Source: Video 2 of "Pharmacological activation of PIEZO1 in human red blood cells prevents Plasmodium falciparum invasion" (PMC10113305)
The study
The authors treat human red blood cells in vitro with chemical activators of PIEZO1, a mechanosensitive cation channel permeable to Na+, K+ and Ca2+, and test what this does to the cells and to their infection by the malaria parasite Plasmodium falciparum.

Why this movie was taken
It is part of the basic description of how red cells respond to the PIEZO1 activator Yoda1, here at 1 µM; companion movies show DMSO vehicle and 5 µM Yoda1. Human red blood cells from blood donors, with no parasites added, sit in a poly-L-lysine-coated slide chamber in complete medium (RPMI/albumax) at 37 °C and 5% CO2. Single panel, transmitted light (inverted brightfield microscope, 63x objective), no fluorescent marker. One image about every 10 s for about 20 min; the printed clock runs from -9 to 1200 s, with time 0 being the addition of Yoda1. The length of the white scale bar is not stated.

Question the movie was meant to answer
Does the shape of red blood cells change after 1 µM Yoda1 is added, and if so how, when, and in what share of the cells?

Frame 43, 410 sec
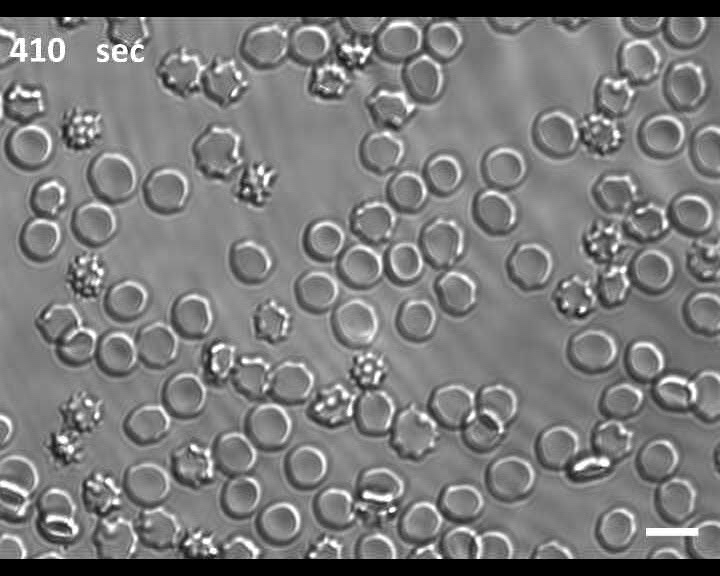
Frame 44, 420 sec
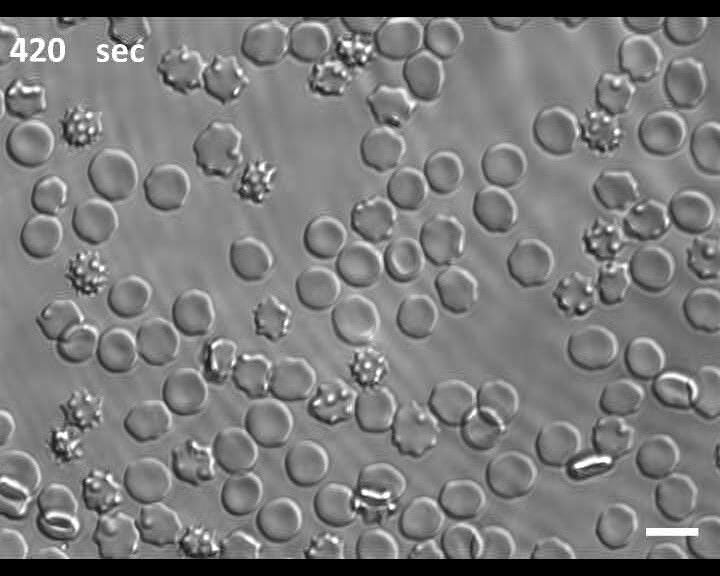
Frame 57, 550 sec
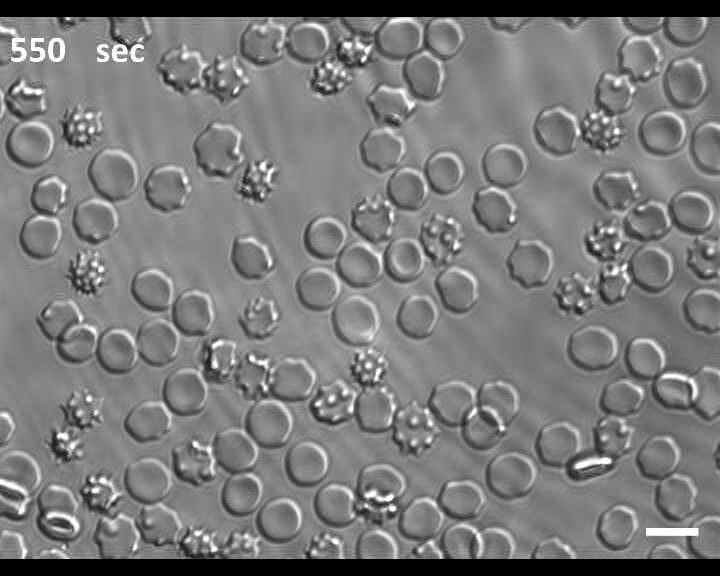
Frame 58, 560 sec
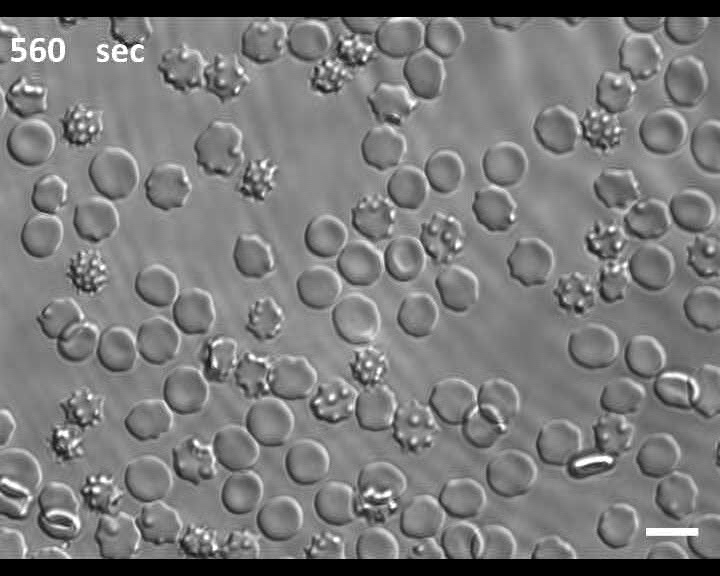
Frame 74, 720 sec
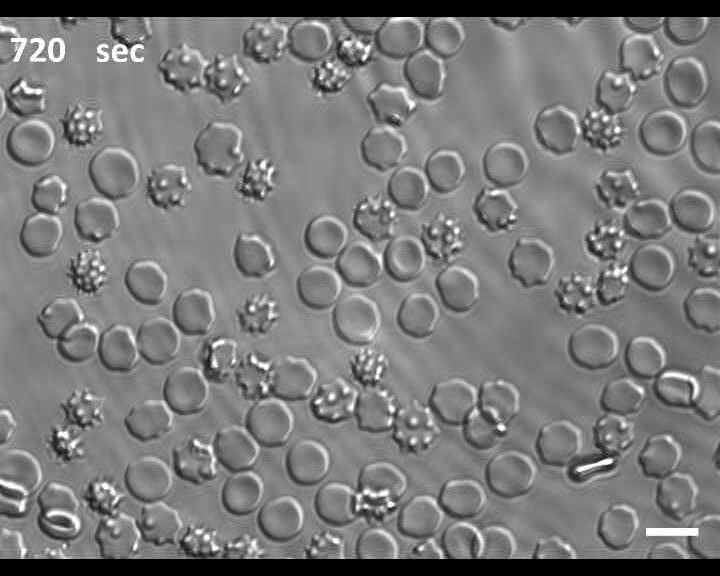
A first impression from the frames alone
Late starters seem less likely to complete the disc-to-echinocyte change, as if the drive fades after about 10-14 min. Seen: the by-eye share of irregular or spiculated cells keeps rising (about 38, 51 and 61 of 98 at 410, 720 and 1200 s), while the fully spiculated share stays near a quarter from 720 s on. The cells still advancing at the end gain knobs or scallops but none becomes compact, and the first relaxations appear from about 600 s. Inference: thresholds that differ only between cells under a constant drive would predict slow starters that still finish. Arrest plus reversal in the same period suggests the drive itself weakens, for example through PIEZO1 or Gardos inactivation, Ca2+ pump activation, or loss of free Yoda1 to albumin, plastic or solution instability. A simpler alternative is that late starters are low-responding cells that would stall at any drive, or that they were not watched long enough.

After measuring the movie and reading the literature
Few red cells finish turning spiky after 15 minutes
After a low dose of a PIEZO1-opening drug, red blood cells go on turning spiky for about 15 minutes, but only 1 of 49 unfinished cells finished in the last 5 minutes; a drug effect that wears off, or simply cells that respond weakly, could each explain this.

The needed test, renewing Yoda1 at 15 min, cannot be run here, and a simulation with unequal cells and no fading drive is not rejected (p=0.10 at the best cut, 0.31-0.36 at others). The cause is therefore open.

What is seen: given 1 µM Yoda1, human red cells leave the disc shape one at a time over 20 minutes. In shuffled, unlabelled crops of 94 cells the changed share rose from 46% to 60% to 68% at 410, 720 and 1180 s, while cells with knobs or spicules levelled off (19, 32, 34%). Wavy cells that advanced fell from 9 of 25 to 3 of 26 in a longer interval (p=0.05). In a second blind round, 1 of 49 starters unfinished at 900 s was fully spiculated at 1190 s; unblinded strips gave nine completions at 600-900 s. The stall is visible.

The first reader's stronger form fails. Six cells became fully spiculated after 720 s, two of which had started only at about 500 s. Many early starters stall as well. With equal waiting, late starters complete less at 280 s (0/20 vs 7/21) but not significantly at 360 or 480 s. Reversals exist, cell 41 completely, but are few and mostly not late starters; after 900 s blind grading found only two doubtful ones. Some cells still begin or gain knobs after 900 s.

In DMSO, 0 of 63 cells gained knobs and the wavy count went from 9 to 11. At 5 µM nearly all cells spiculate within 70 s; at 10 µM they recover over tens of minutes. No movie repeats the dose and duration. Focus was reset about ten times, but no spiculated cell lost its grade.

The paper already plots a fading signal: bulk calcium at 1 µM peaks early and falls to about a third by about 8 min (Fig 1a), the text calls echinocytosis transient, and Suppl Fig 1 counts recovery at 10 µM. That fall precedes the stall by minutes, so shape would have to lag or integrate calcium; this is inference across separate assays. PMC12384225 reports calcium decline and cell variability with Yoda1.

My reading: fading drive plus unequal cells about 50%, unequal cells alone about 35%. What remains new is per-cell timing in one movie: modest, and a new case of a known kind.

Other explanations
1. Cell heterogeneity alone, late starters being weak responders (about 35%). FOR: not rejected by simulation (p=0.10-0.36); early cells 21, 22, 98 stall too; the gap fades with longer waits. AGAINST: full reversal of cells 41 and 33; sharp stop near 900 s, though that cut is post hoc.
2. Short watching time (about 8% as the whole cause). FOR: the two late starters that finished needed about 300-340 s; cells starting after 840 s have <=360 s. AGAINST: 0/11 with onset >650 s and 360 s of waiting; 1 of 49 unfinished cells, most of them early or middle starters, finished in the last 290 s.
3. Focus or grading artefact (about 7%). FOR: repeated refocusing; single grader; cells 37 and 87 'reverse' doubtfully. AGAINST: no grade 3 cell lost through any refocus; DMSO stable, 9 then 11 of 63.
4. Loss of free Yoda1 to albumax, cells or plastic: a form of the fading drive. Hint only: 5 µM single-cell Fluo-4 decays in 5 min in RPMI/albumax (Suppl Fig 4) but stays high in RPMI (Fig 1a); photobleaching could do the same.
5. Poly-lysine adhesion restraining flattened cells: untested.

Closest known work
Nearest: PMC10113305 (source, opened). Same drug, cells, transient calcium at 1 µM and transient echinocytosis. Left as new: per-cell timing at 1 µM, i.e. asynchronous starts to 20 min, few completions after 900 s (1 of 49), shape outlasting the bulk calcium peak.
PMC12384225 (opened, passages): human red cells, Yoda1; calcium rises then declines, cells vary, pumps invoked. No shape kinetics in passages read.
PMC10365639 (opened, passages): 625 nM Yoda1 hyperpolarises then repolarises, linked to calcium removal. No shape kinetics in passages read.
PMC10813235 (opened, passages): Yoda1 for 30 s raises calcium and echinocyte share. No completion kinetics in passages read.
PMC4456639, PMC5732905, PMC7674503: search hits, not opened.
Seven searches found no onset-versus-completion analysis; they match titles and abstracts only.

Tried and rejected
Whole-cell texture as automatic stage score: dominated by focus steps and neighbouring edges. Automatic segmentation: 60 of about 105 cells, replaced by hand-placed centres. First blind tally failed on a transcription error and is discarded; grades re-entered row by row. Rejected: 'fully spiculated share flat from 720 s', 'none becomes compact', and my first statement that completions stop entirely (blind re-grading gives 1 of 49). Simulated against two no-clock-effect models: one rejected at the 900 s cut, the heterogeneous one not.

